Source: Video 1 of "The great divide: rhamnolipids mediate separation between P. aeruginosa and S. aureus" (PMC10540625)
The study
The authors grow Pseudomonas aeruginosa on soft agar, where it swarms outwards as branches called tendrils, and test how it interacts with Staphylococcus aureus, antibiotic-treated bacteria and various molecules placed in its path.

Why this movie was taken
It is part of a survey of S. aureus clinical isolates with and without the antibiotic tobramycin. Two whole Petri dishes (100 mm, 0.5% agar) are shown side by side. In each, wild-type P. aeruginosa is spotted at the centre (5 µL) and S. aureus clinical isolate 5 (label CISa5) at six satellite positions (6 µL each) on a circle 5.8 cm across. Left: untreated S. aureus. Right: S. aureus mixed with tobramycin (TOB, 0.5 mg/mL) just before spotting. No stain or fluorescent marker is described; these are greyscale images, per the methods from a flatbed scanner at 37°C. One image every 30 min after inoculation, over 18 h; no clock or scale bar.

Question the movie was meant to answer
How do the S. aureus spots and the P. aeruginosa swarm develop over time, and does tobramycin treatment of the S. aureus make any difference to either?

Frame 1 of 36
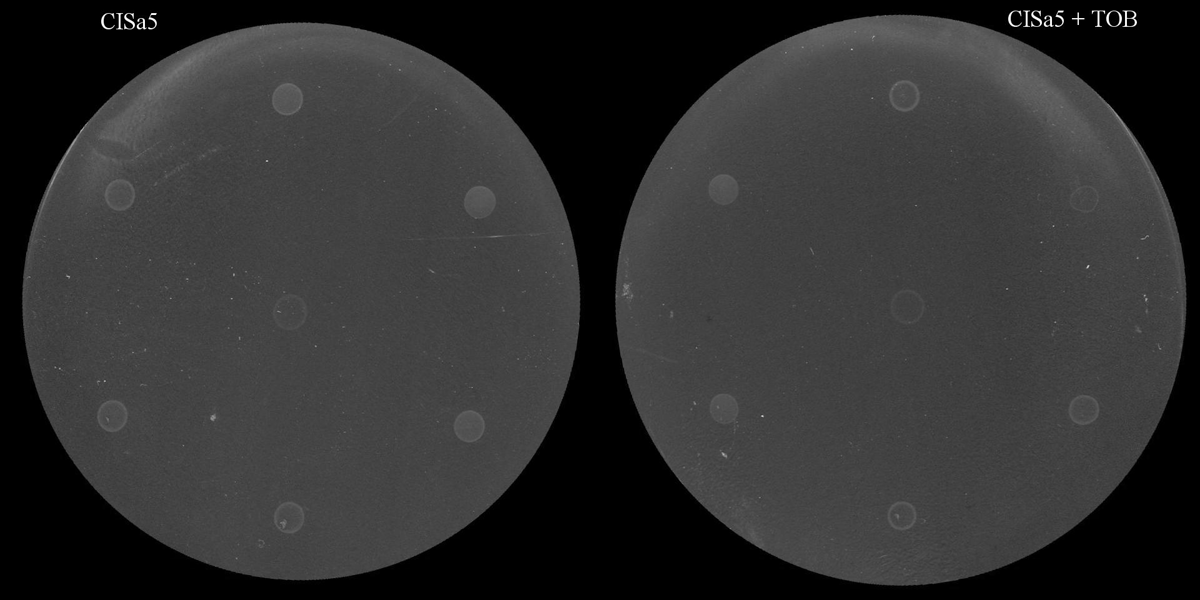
Two bacterial species have just been placed on soft agar and neither has visibly grown or moved, so the discs are essentially the inoculum. With no stain, contrast probably comes from light scattered by the deposited cells and, in the few evenly filled satellites on both plates, from liquid not yet absorbed. The central P. aeruginosa is a thin, faint disc with a slightly denser rim, probably cells carried to the edge as the drop dried, and no tendril leaves it. Most S. aureus satellites are denser. They look broadly alike with and without tobramycin, apart from one very faint treated spot, which may reflect uneven deposition or lighting.

From other work, P. aeruginosa first multiplies, then quorum sensing turns on rhamnolipid surfactants; these wet the surface and let flagellated cells spread together as branching tendrils. S. aureus lacks flagella, so its spots will probably thicken in place, although on very wet agar it can spread passively on water and its own surfactants, the phenol-soluble modulins (PMC4850448). Tobramycin binds the bacterial 30S ribosome and corrupts protein synthesis, so it should stop sensitive S. aureus from growing, though a resistant isolate could persist.

The experiment asks whether approaching tendrils enter, cover or avoid the S. aureus, and whether drug treatment changes that. Tobramycin diffusing into the agar could also inhibit P. aeruginosa directly, so avoidance alone would not prove a signal from S. aureus.

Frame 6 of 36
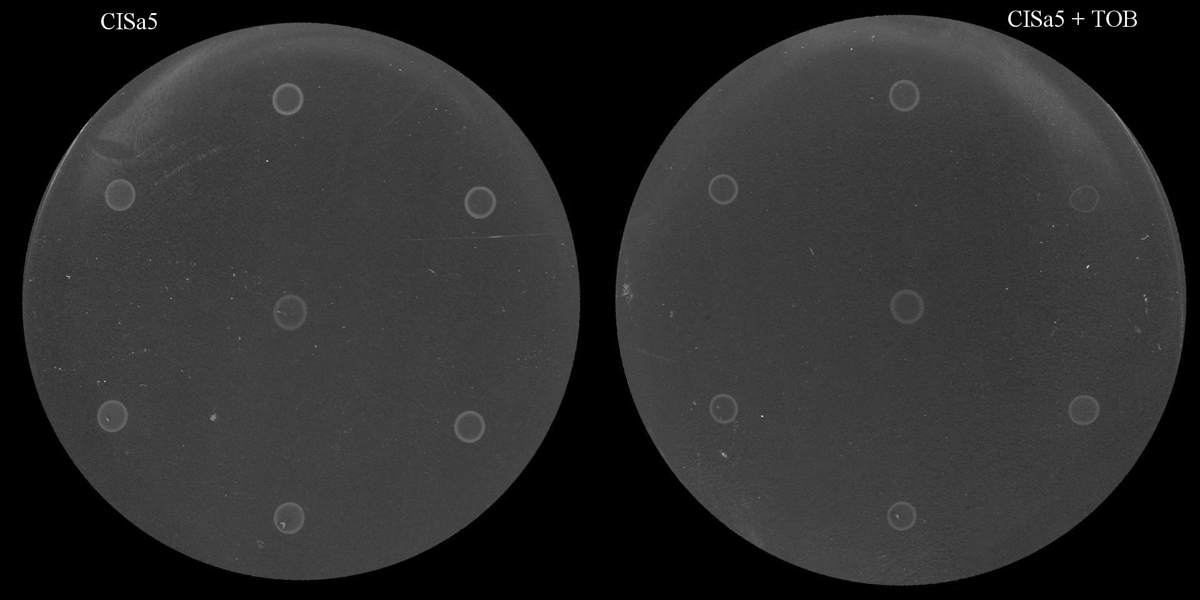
P. aeruginosa is now multiplying in place: over about 2.5 h its central disc and rim grow denser on both plates, mostly in the last hour, after a period with little visible change that fits lag and early doublings too sparse to scatter much light. Its edge stays smooth and no tendril leaves it, so the population has probably not yet built up enough quorum signal and rhamnolipid to spread. Its similar thickening on both plates suggests tobramycin has not reached the centre at an inhibitory dose.

Untreated S. aureus also thickens, most clearly at the rims, without spreading, whereas the treated spots change little. This early divergence fits tobramycin blocking protein synthesis, though it cannot separate killing from arrest.

Five satellites that began as filled discs become rings within 30 min, much too fast for growth, as their last liquid dries and leaves cells mainly at the rim.

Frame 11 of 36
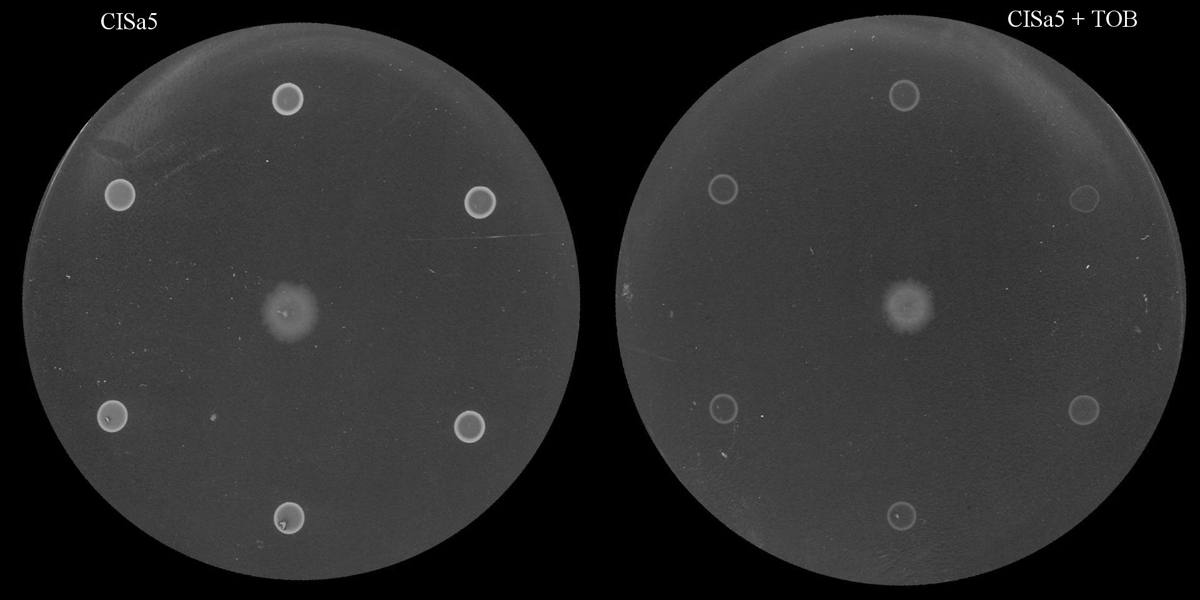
P. aeruginosa has switched from thickening in place to spreading as a group. Its spot first fills in from the rim while keeping its outline; then, in the last 1.5 h or so, its edge roughens into short lobes and advances on all sides. This order fits a population that has become dense enough to make rhamnolipid and wet the agar, with flagella probably driving the spread, although growth and osmotic swelling could contribute. The lobes may seed tendrils, but none has formed yet.

The swarm beside untreated S. aureus is slightly ahead, at about 1.7 times its earlier width against 1.5. With one plate each, agar moisture or inoculum could explain this as easily as tobramycin. Neither swarm leans toward or away from the satellites, which remain well beyond its edge.

Untreated S. aureus becomes much denser without widening, as expected for non-flagellated cells piling up: its rims gain about threefold in contrast. The treated spots remain faint rings and their rims gain only about a third, so tobramycin suppresses most growth and this isolate does not behave as resistant at this dose. The small gain could be weak residual growth or the deposit drying.

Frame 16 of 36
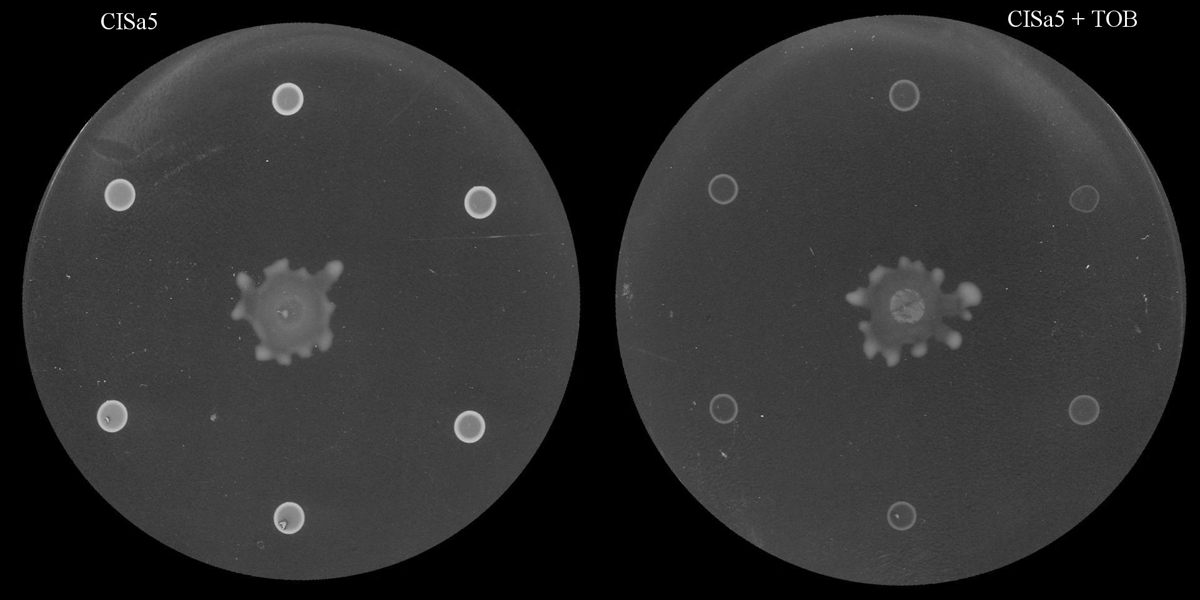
P. aeruginosa has begun true swarming: its even outward spread has broken up into tendrils on both plates. The edge first advances as a nearly round front, then selected lobes outrun the rest. Beside untreated S. aureus, the longest tip moves several times faster in the last half hour than the round front did. Tips become dense while the swarm behind them thins, so cells are probably being carried outward faster than growth replaces them. Rhamnolipid-driven surface flow can amplify small bulges this way, with flagellated cells adding motility.

The treated plate's swarm, slightly smaller earlier, forms tendrils about 30 min sooner, so the other swarm's size lead did not predict earlier branching. That could be plate variation. Tobramycin has clearly not blocked swarming here. The longest tendrils still end far short of the satellites, in gaps between them, too early to call avoidance.

Untreated S. aureus keeps piling up in place, its colony centres gaining roughly half again in density as its rims begin to level off. The treated spots stay faint, with another small gain at the rims but nothing resembling recovery to untreated density.

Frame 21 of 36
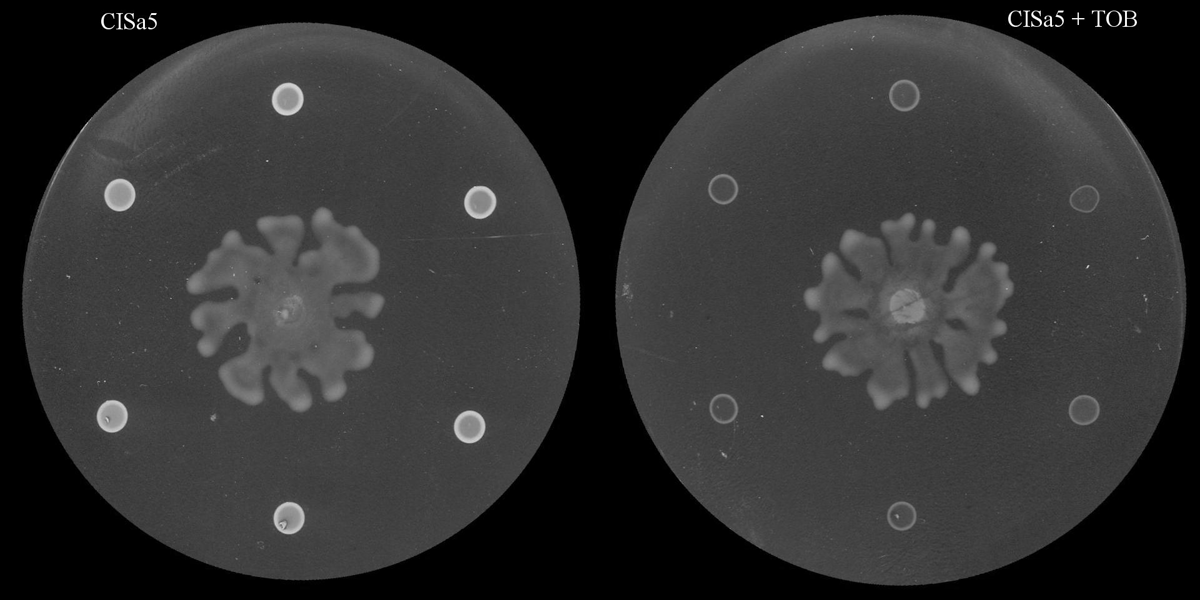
P. aeruginosa is now expanding by widening and splitting its tendrils, and both swarms roughly triple in area, so neither plate grows clearly faster. The early leading tendrils swell into fans and lose much of their lead as neighbours catch up, then their broad fronts divide into new tips. That suggests a wet, dense front that becomes unstable once it is wide, with rhamnolipid surface flow and motility probably acting together. Narrow lanes between many neighbouring tendrils stay empty. In other work, the rhamnolipid precursors called HAAs repel tendrils, whereas rhamnolipids attract or repel depending on type and concentration (PMC10540860).

The swarms are nearly equal in size, so the earlier difference has gone. The treated plate has slightly more tips, about 15 against 12, and narrower ones, which may be plate variation. Tips reach only about halfway to the satellites, and some beside untreated S. aureus point straight at spots, so the earlier preference for gaps has not held up.

Untreated S. aureus interiors thicken slightly. Treated rims also gain slowly, still far below untreated ones, so any residual growth is weak.

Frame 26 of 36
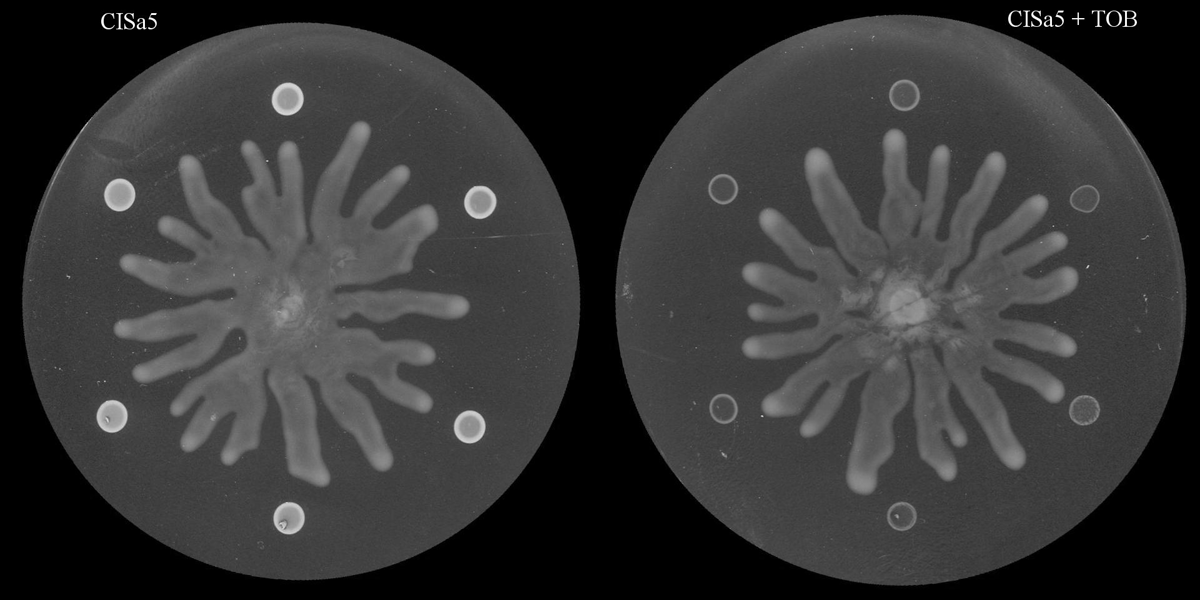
P. aeruginosa finishes splitting its broad fronts, then shifts to lengthening. Tips rise from about 12 to 18 beside untreated S. aureus and from 15 to 19 on the treated plate during the first 1.5 h, after which no more form and the tendrils run outward as long fingers. Leading tips nearly double their pace before steadying at roughly three quarters of a satellite's width per half hour, and the swarms become about 1.7 to 1.8 times as wide. Dense tips leading thinner trunks suggest cells and surfactant concentrate at the advancing ends, while persistent gaps fit tendrils keeping apart. Around the original spot the surface turns patchy and dense, more so on the treated plate, probably from continued growth or matrix among cells left behind.

The swarms remain similar in size and their tip counts nearly match. Beside untreated S. aureus, tips facing the top spot advance more slowly than a neighbour running into a gap, and the lowest tip begins to angle aside. The treated plate's top-facing tip shows no such slowing. This may be early avoidance, but no tendril has clearly touched a spot.

Untreated S. aureus changes little. Treated spots stay faint; the one nearest a tip suddenly turns grainy before contact. A clear surfactant layer is known to run ahead of tendrils (PMC10327653), so wetting is more likely than regrowth.

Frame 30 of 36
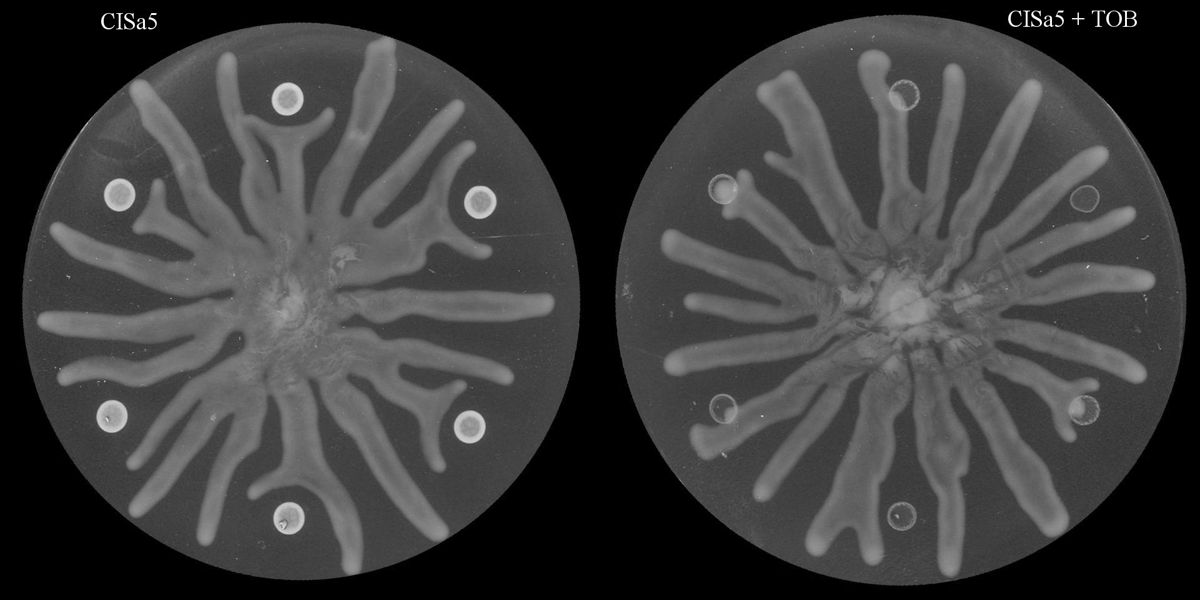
P. aeruginosa now clearly avoids living S. aureus. On the untreated plate, tendrils facing spots slow about half a colony width away, flatten and fork, the arms growing around the colony without contact, while tendrils in the gaps run on to the plate edge. Turning at a distance points to something reaching beyond the colony, probably secreted S. aureus products or altered surfactant flow. In the study's companion surfactant movies, the swarm's clear liquid front splits around untreated S. aureus of another strain, and other work holds that tendrils move only on that layer (PMC10540860). Nutrient depletion alone seems less likely, since tendrils there do reach live P. aeruginosa lacking rhamnolipid.

Tobramycin treatment weakens this standoff without abolishing diversion: four tendrils overlap treated rings. Two pass by and continue outward, while the other two push into the ring, slow, and fork around it, perhaps because of residual drug, cell debris or the dried rim. Contact argues against diffusing tobramycin as the main repellent and suggests strong avoidance needs active or abundant S. aureus.

Treated rims turn beaded as tips approach, faintly even at rings no tendril touches. Tobramycin-treated P. aeruginosa spots do the same in a companion movie when the liquid front passes, supporting wetting over regrowth. Untreated centres become slightly mottled without contact, perhaps for the same reason.

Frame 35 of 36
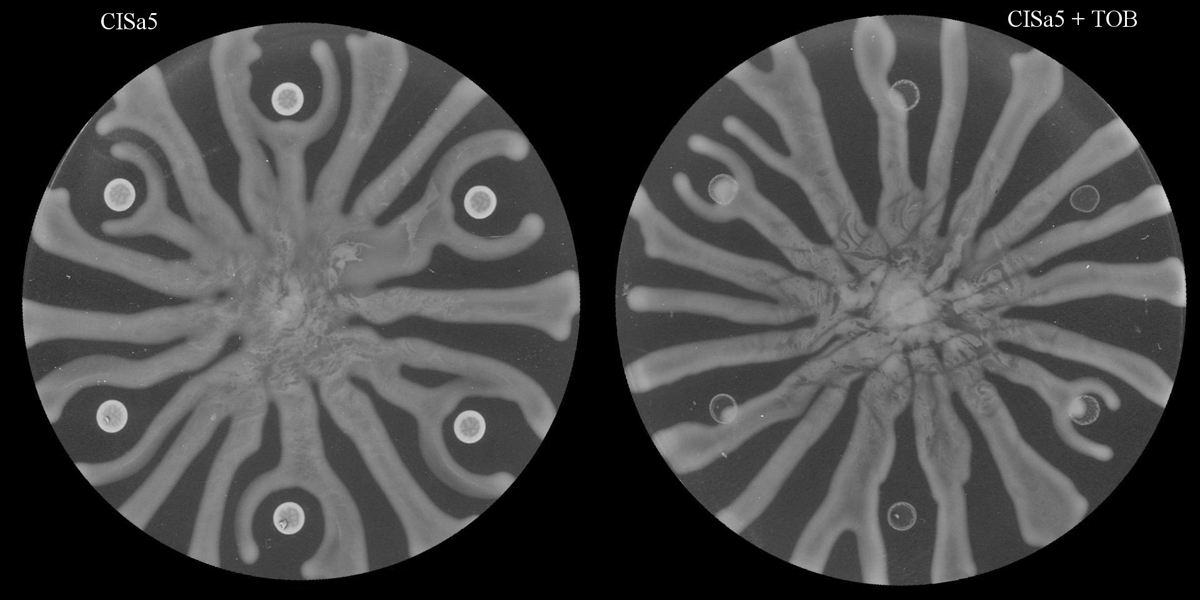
P. aeruginosa now encircles living S. aureus without visibly overrunning it. On the untreated plate, forked arms curve around five colonies, leaving a cell-poor moat. At the top and lower-right colonies, an inner arm fuses with a neighbouring tendril rather than crossing the moat, suggesting the barrier near S. aureus outweighs whatever keeps tendrils apart. The moat is uneven: the top fork creeps almost to the colony edge, leaving only a sliver of bare agar, so any repellent probably acts locally rather than as a fixed wall.

Treated spots still allow contact, but the two tendrils that forked there extend long arms around their rings even as cells brighten the ring interiors. Diversion without exclusion could reflect residual drug, debris or the dried rim. The two other contacting tendrils pass by and reach the dish edge.

Elsewhere, tips hit the edge, then many broaden and become dense as cells and fluid pile up. The swarm gains less area each half hour, and arms with open agar ahead slow too, while the existing tendrils thicken by about a quarter to a third in mean density. Untreated S. aureus does not widen, and treated rings show no clear regrowth.

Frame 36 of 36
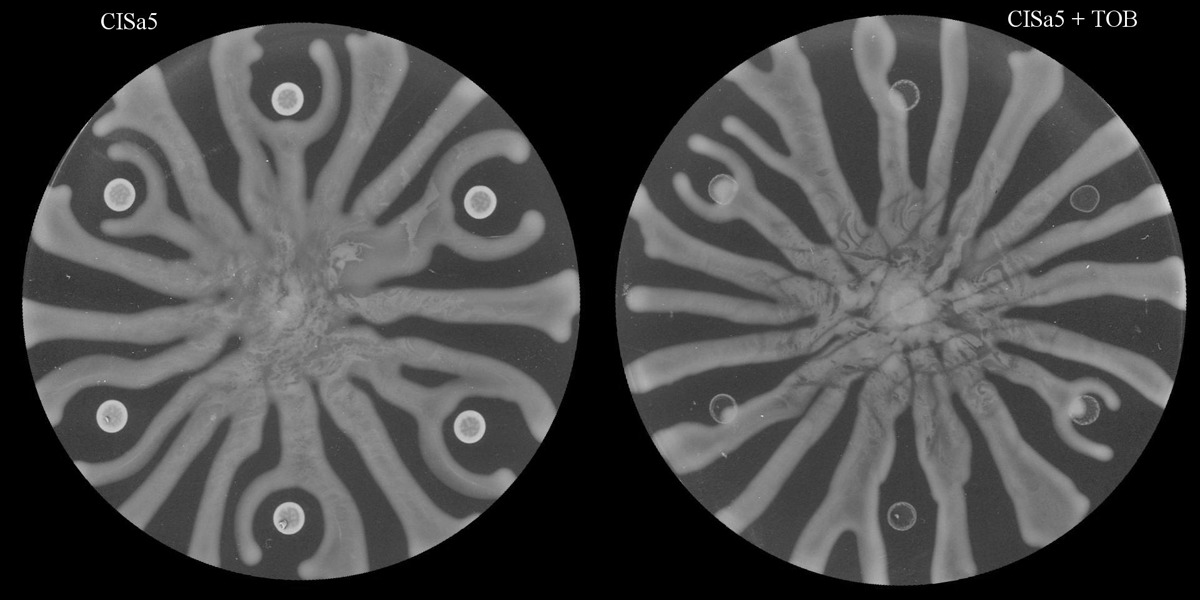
P. aeruginosa is still moving in this last half hour, but slowly. Arms around untreated S. aureus creep forward at their dense tips, and beyond the upper-right colony both ends hook inward toward each other. Several tips at the dish edge spread sideways, while arms around the treated rings barely advance. Each swarm gains only about 1 to 2% in area, against more than 10% per half hour when the tendrils were running freely, yet its mean density rises about 6%. The population has therefore shifted from spreading to filling in. Arms slow even with open agar ahead, so lack of space alone does not explain it; drying, falling surfactant flow or nutrient depletion may contribute.

The standoff persists: untreated S. aureus remains dense and uncovered inside its moats, with no visible sign of lysis, although cell death could go unseen at this scale. Treated spots remain faint, four still overlapped by tendrils. The two untouched treated rings lie in gaps between tendrils, so they are not by themselves evidence of avoidance.

Overall, tobramycin suppresses S. aureus growth and permits contact without preventing swarming. Whether avoidance needs live cells, their abundance or their secretions remains unresolved, because treatment alters all three.

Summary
On soft agar, P. aeruginosa spreads as a collective: it first grows dense, then probably wets the surface with quorum-controlled rhamnolipid while flagella help move the population. S. aureus, lacking flagella, stays where it was spotted. Counting from the first image, P. aeruginosa thickens in place by 2.5 h, spreads as a lobed disc by 5 h and sends out tendrils from about 6.5 to 7 h. These widen and split until about 11.5 h, then lengthen rapidly, reaching the treated satellites by about 13.5 h. Untreated S. aureus becomes dense without widening, mostly within the first 7.5 h. Tobramycin-treated spots remain faint rings, as expected if the drug blocks protein synthesis, although their rims gain slowly until the swarm arrives.

From about 13.5 h, tendrils facing untreated S. aureus fork short of the colonies. By 17–17.5 h, arms curve around five of the six, leaving cell-poor moats, while other tendrils have reached the dish edge. On the treated plate, four tendrils overlap S. aureus rings, though two also send arms around them. Expansion slows late but has not stopped in the last image, and the tendrils keep growing denser.

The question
The movie answers partly. Tobramycin clearly suppresses visible S. aureus growth: untreated spots are dense by frame 11, while treated spots remain faint outside areas covered by the swarm through frame 36. The small rise in treated rims, about 2.5-fold by frame 26 against five- to sevenfold untreated, could be weak residual growth or drying. The drug does not prevent P. aeruginosa swarming, and the swarms are similar in size throughout the tendril stage. Treatment does change the encounter: untreated colonies are avoided and encircled without clear contact, whereas four treated rings are contacted (frames 28 to 36). Some diversion remains around two of these. One plate per condition limits certainty, tendril paths vary by chance, and the movie cannot separate S. aureus viability, abundance and secretions, or residual drug effects, as the cause.

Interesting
1. Tendrils fork and curl around untreated S. aureus instead of simply stopping. In companion movies, the swarm's surfactant front splits around S. aureus and even around inert silicone fluid, and tendrils follow. S. aureus phenol-soluble modulins have been reported to repel swarms (PMC10540860), so deflected surfactant flow is a strong candidate; sensing and nutrient depletion remain possible. The pattern is clear, its cause uncertain here. Spot cell-free supernatant, washed killed cells at matched density, or a modulin-deficient mutant, image the surfactant, and compare moat widths.

2. Treated S. aureus rings turn grainy as tendrils approach, faintly even at the lowest ring, which is never overlapped. Surfactant probably runs ahead of the visible swarm and disturbs the deposit, because tobramycin-treated P. aeruginosa spots turn grainy in a companion movie when the liquid front passes; a few regrowing survivors are less likely. Fairly high confidence. Use a rhamnolipid-deficient mutant at the centre and plate the rings for S. aureus survivors.

3. The swarm centre develops patches and dark folds late, more sharply on the treated plate. Matrix production, drying or buckling of a growing film could explain this; a tobramycin effect is only a guess from one plate. Repeat with drug-only satellites and matrix-deficient P. aeruginosa, and measure surface height and agar moisture.

